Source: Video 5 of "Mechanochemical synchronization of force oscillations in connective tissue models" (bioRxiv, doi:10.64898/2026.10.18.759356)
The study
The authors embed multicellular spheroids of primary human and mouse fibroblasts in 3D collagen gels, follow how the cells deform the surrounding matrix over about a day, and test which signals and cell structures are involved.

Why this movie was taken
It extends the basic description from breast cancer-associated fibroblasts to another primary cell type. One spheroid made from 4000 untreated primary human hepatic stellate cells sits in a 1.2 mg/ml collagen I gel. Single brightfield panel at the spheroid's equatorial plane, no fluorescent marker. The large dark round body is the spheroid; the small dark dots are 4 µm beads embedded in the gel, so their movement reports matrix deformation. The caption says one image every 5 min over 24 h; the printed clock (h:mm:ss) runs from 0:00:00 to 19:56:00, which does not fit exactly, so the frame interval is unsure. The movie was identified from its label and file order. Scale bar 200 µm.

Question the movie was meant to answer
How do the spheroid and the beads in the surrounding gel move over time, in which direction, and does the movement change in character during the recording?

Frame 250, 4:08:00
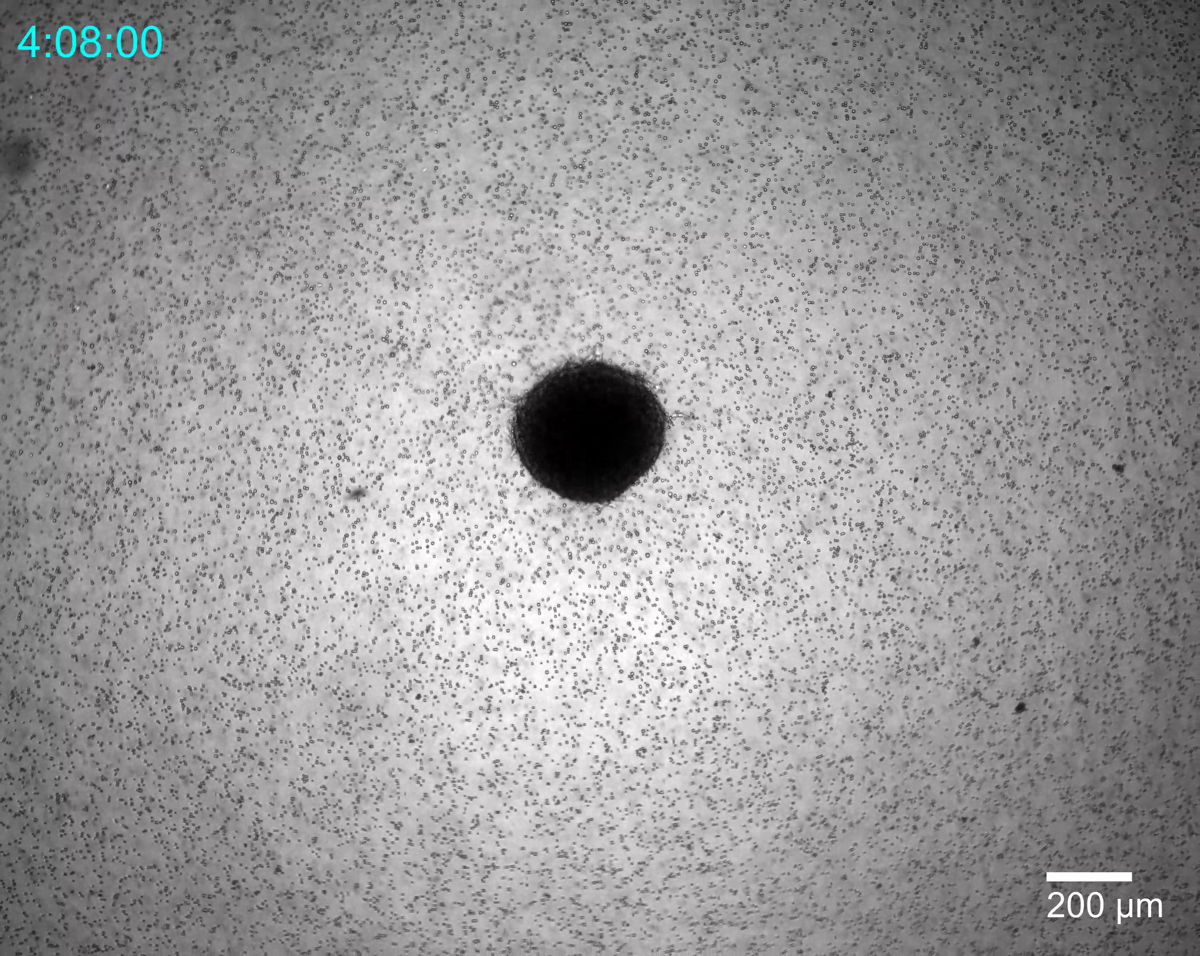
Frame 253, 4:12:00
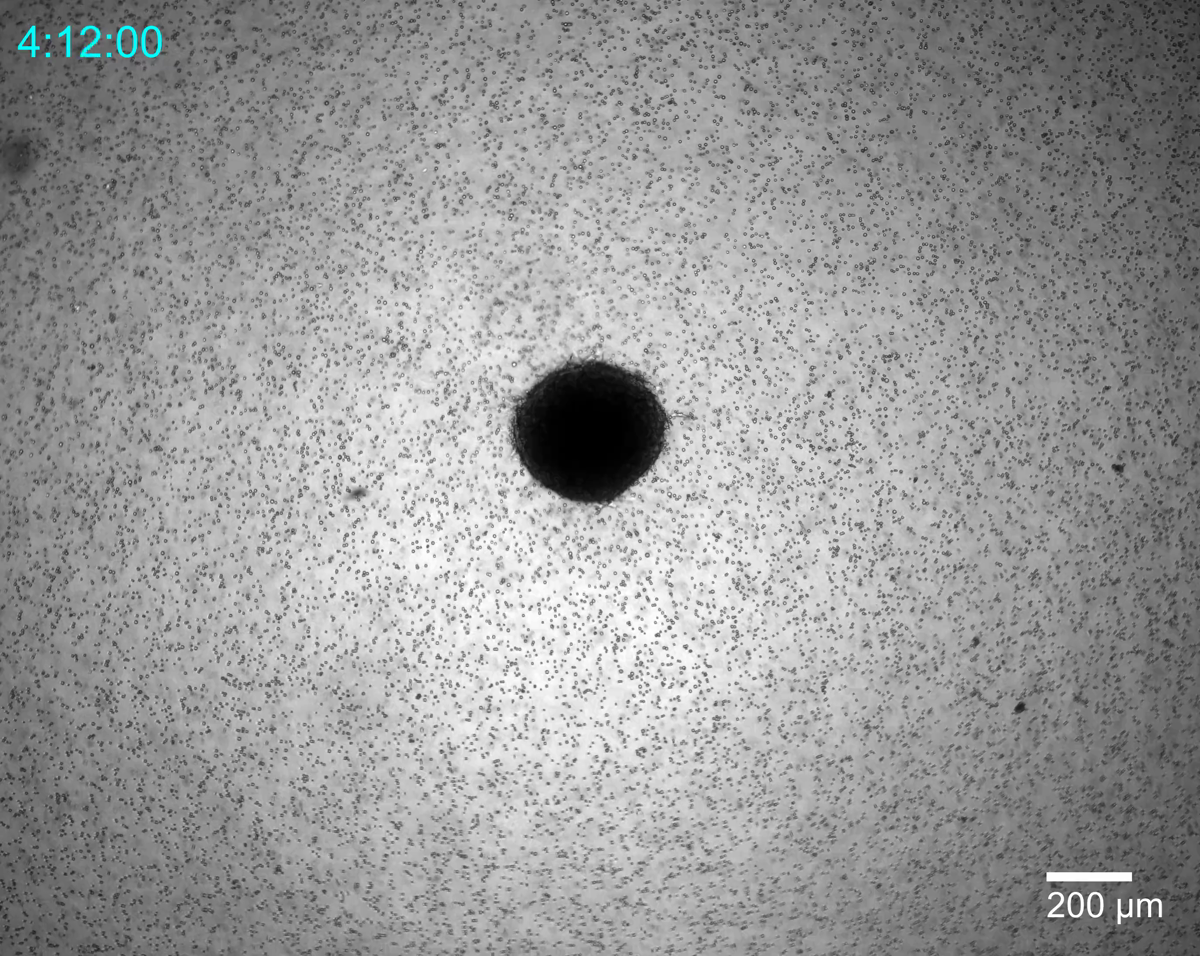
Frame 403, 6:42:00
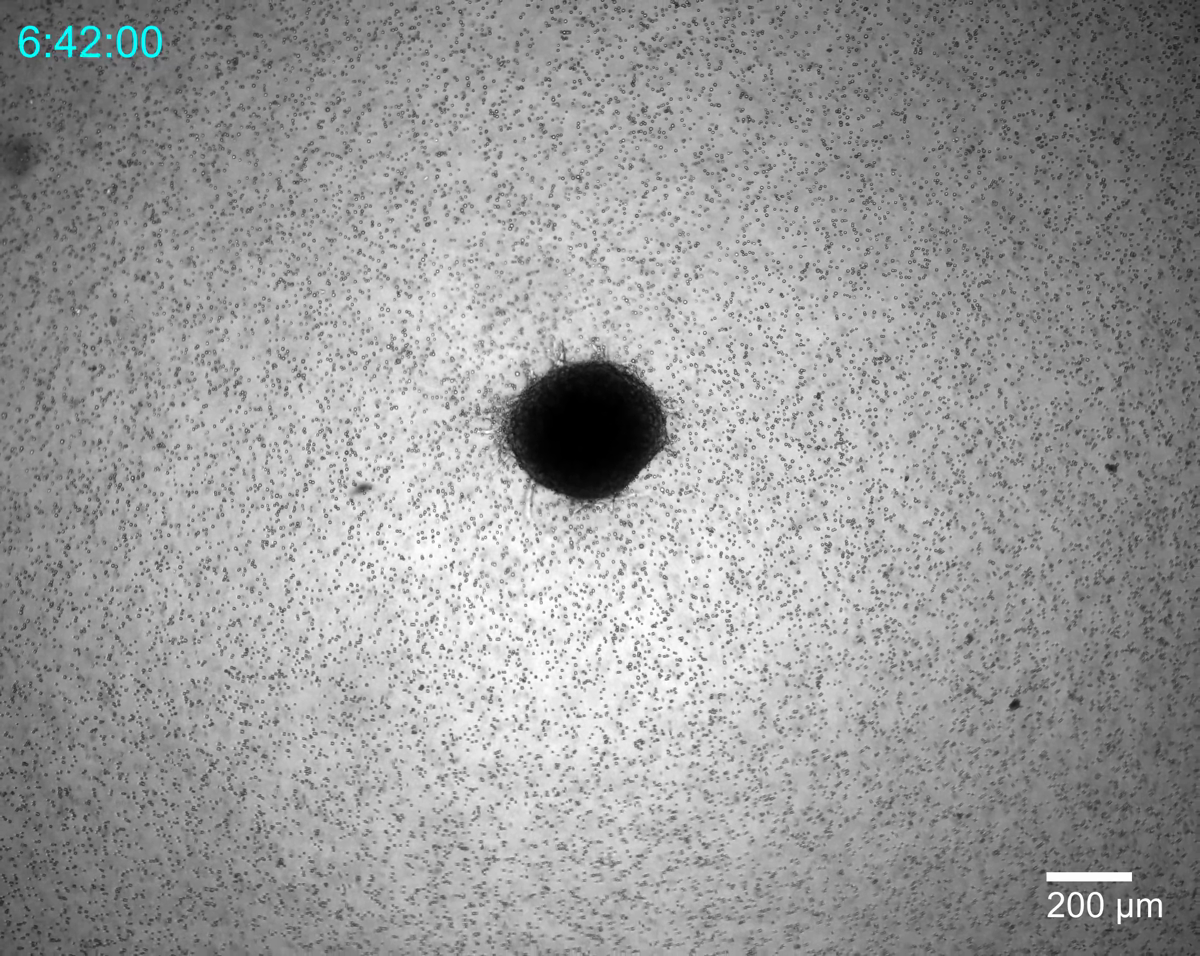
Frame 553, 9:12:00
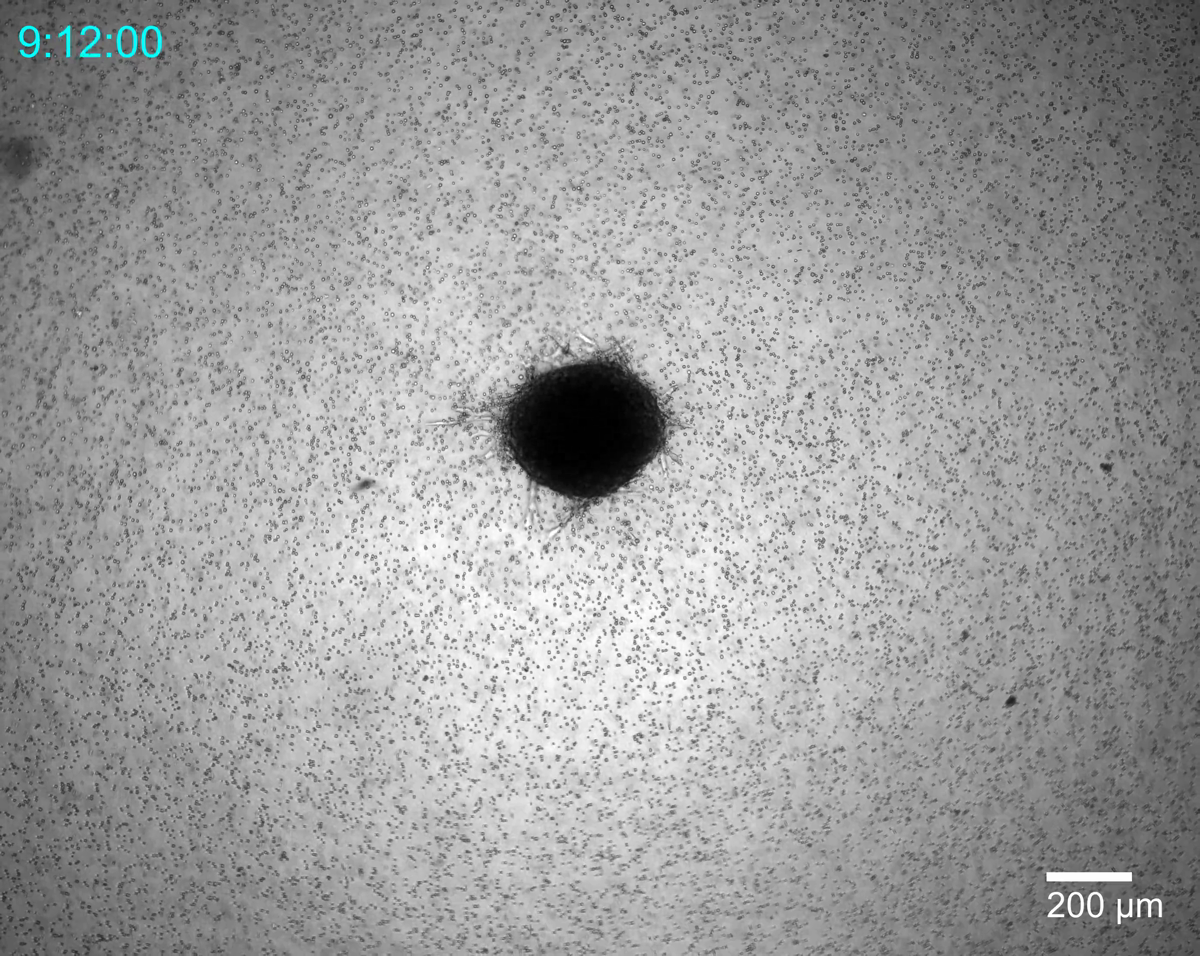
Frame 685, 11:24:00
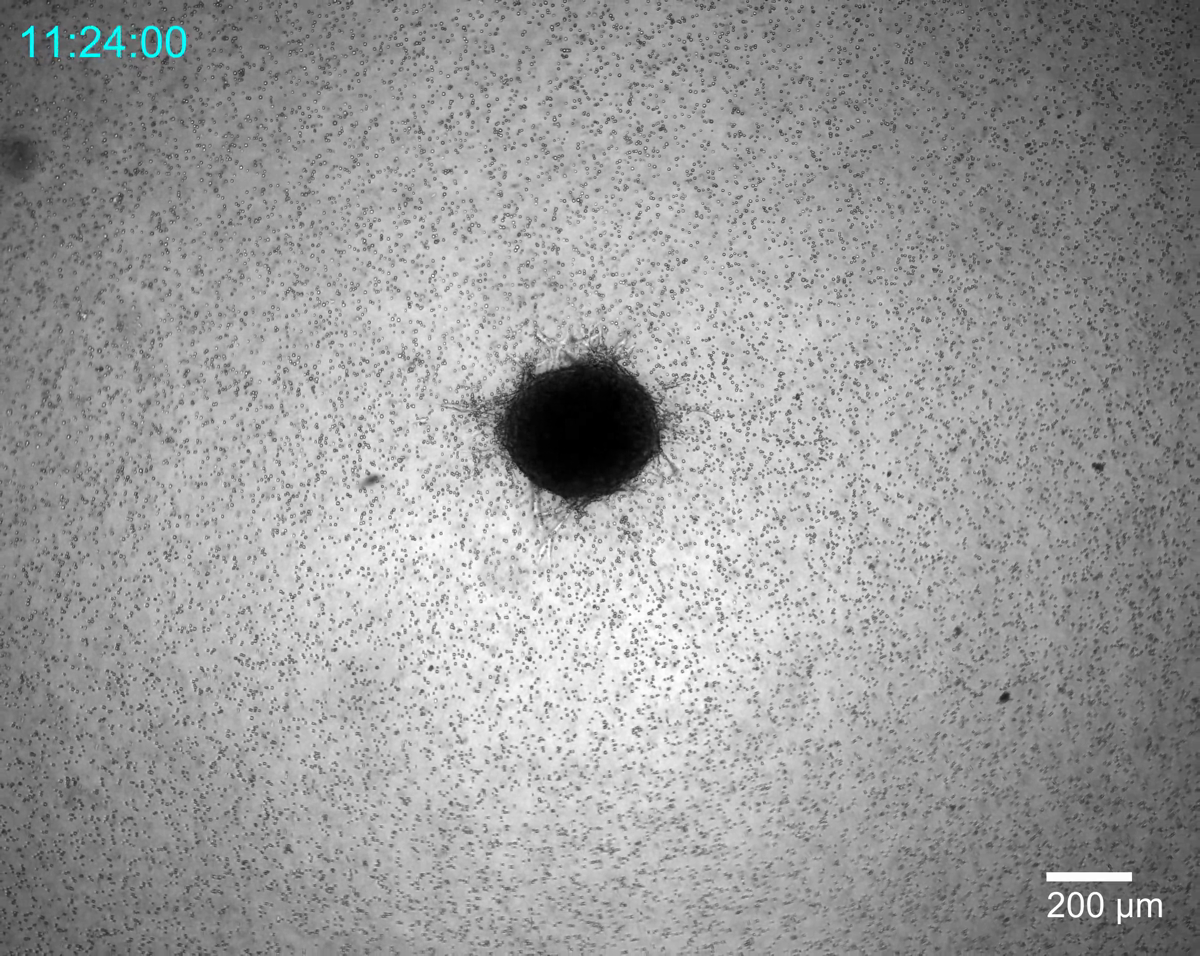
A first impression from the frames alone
Repeated abrupt collective releases with rapid recovery in a non-cancer primary cell type. Seen: eleven times from about 3:20, matrix on all sides springs outward within 4 to 10 clock minutes and returns in about 10 to 30, with opposite sides starting within about one image of each other. Established knowledge: similar whole-spheroid twitches were reported for breast cancer mesenchymal spheroids. Inference: thousands of stellate cells share a fast signal, or a local yield spreads mechanically, and adhesions survive. Seeing it in liver scar-forming cells suggests a general property of mesenchymal collectives. The cause is not shown, and this is one spheroid.

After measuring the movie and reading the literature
Liver stellate-cell spheroid repeatedly lets go, then re-grips
One ball of human liver stellate cells steadily pulls in the gel around it, but eleven times in 20 hours it slackened on all sides within minutes and pulled the gel back within 10 to 24 minutes, which the source paper already plots and names as force oscillations.

The spheroid of human hepatic stellate cells pulls on its collagen almost steadily for 20 hours, and repeatedly lets go. No drug, calcium signal, cell-free gel or second stellate-cell spheroid was filmed, so what follows describes one spheroid and leaves the cause untested.

Bead tracking shows the gel creeping inward by about 0.2 µm per image, interrupted by eleven outward movements that pass a strict threshold, from 3:20 to 18:18. In eleven of eleven, all eight sectors move outward. The gel loses 1.4 to 6.1 µm of inward displacement in 6 to 10 minutes and is back at its earlier position 10 to 24 minutes later; part of that return is ordinary background pulling. The motion weakens with distance, reaches beyond a millimetre and has no tangential part. The spheroid's dark area grows by 3 to 6% each time. A stage jump, splice or drift would not do this. The observation is confirmed.

The interpretation is only partly supported. The same kind of event occurs about every 24 minutes in cancer-associated fibroblasts but just three times in the healthy breast fibroblast movie. One ERK-inhibited spheroid still contracts the gel with far fewer and smaller pulses. That favours a cell-driven event. A shared disturbance is not fully excluded: two spheroids farther apart in one field still correlate weakly (0.37), against 0.70 for a close pair and about zero between separate fields. Return of the gel argues against rupture, but reversible adhesion slip would look the same. Whether a chemical signal or a mechanical wave carries the release cannot be read here, because the sectors differ by less than one image and no side leads. The step to mesenchymal collectives in general is too wide, since the paper reports no visible pulses in several established lines.

The finding is in the source paper. The authors say that stellate-cell spheroids show force oscillations and cite this movie. Their Figure 1c plots a stellate-cell force curve whose dips match all eleven events and the two small notches, so it is very probably this spheroid. They tested calcium, gap junctions and contractile signalling, mainly in breast fibroblasts. Synchronized twitches in breast cancer mesenchymal spheroids were already in print in 2020.

Two corrections remain. The match supports the printed two-minute clock over the caption's five minutes. The caption's 20 to 30 minute interval does not fit this movie, where releases average 90 minutes apart; the paper's own plots show stellate-cell intervals that long.

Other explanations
(1) Stage, focus or frame artefact: about 0.01. Motion is radial with no tangential part, falls with distance and has a multi-image recovery. 
(2) Shared plate or incubator disturbance: about 0.04. For it: the more distant CAF pair in one field still correlates at r = 0.37 at lag 0, so my earlier reading of those plotted traces as simply out of phase was too strong. Against: the near pair correlates at 0.70, distance matters, and spheroids in the two separate fields correlate at 0.00 to 0.08, although those fields may have been recorded at different times. The 0.37 may be matrix coupling, bead-field crosstalk or shared motion. The nearly quiet ERK-inhibited panel also argues against, with the same timing caveat. 
(3) Collagen rupture or loss of adhesions: about 0.05. Against: return within 24 min in 11 of 11, and the authors report no visible fibre rupture in SI Video 7 (caption only). Reversible partial adhesion slip cannot be excluded in brightfield.

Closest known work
PMC13738475 (source preprint, seen in search; read through its supplement PDF): same movie, same events. 
PMC7192581 (eLife 2020, opened at passages): nearest independent paper. Collective twitching in primary Luminal B breast cancer mesenchymal spheroids: relaxation then re-contraction, radially symmetric, synchronized, done in 20 min, starting after 2 h. Differs only in cell type and frequency; it too infers a fast-moving signal. 
PMC3653915 (PLoS One 2013, opened at passages): single rat myofibroblast calcium oscillations, 65-84 s, tied to micro-contractions; much faster, not collective. 
PMC11078555 (APL Bioeng 2024, opened at passages): a tumour explant with a 'pulsation motion'. 
Left as new after the source paper: nothing in the observation. Searches for spontaneous stellate-cell contraction found nothing closer.

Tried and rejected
A MAD-based threshold under-counted CAF events (3) because pulses fill the record; a rolling-median baseline with a fixed 0.25 px cut gave 53. Wave direction: sector lags are below sampling and the first sector varies. The 'brief force increase' before release: not resolved in HSC at 2 min (ratio -0.02) nor in CAF at 4 min (-0.04), so no contrast is claimed. A random-direction null also gave few crossings (1.1 against 31 images) but is weak because it averages directions; the tangential null is the one relied on. The distant pair was first judged out of phase by eye; measured, it is weakly correlated (0.37). The Fig. 1c match was by eye, not digitised.

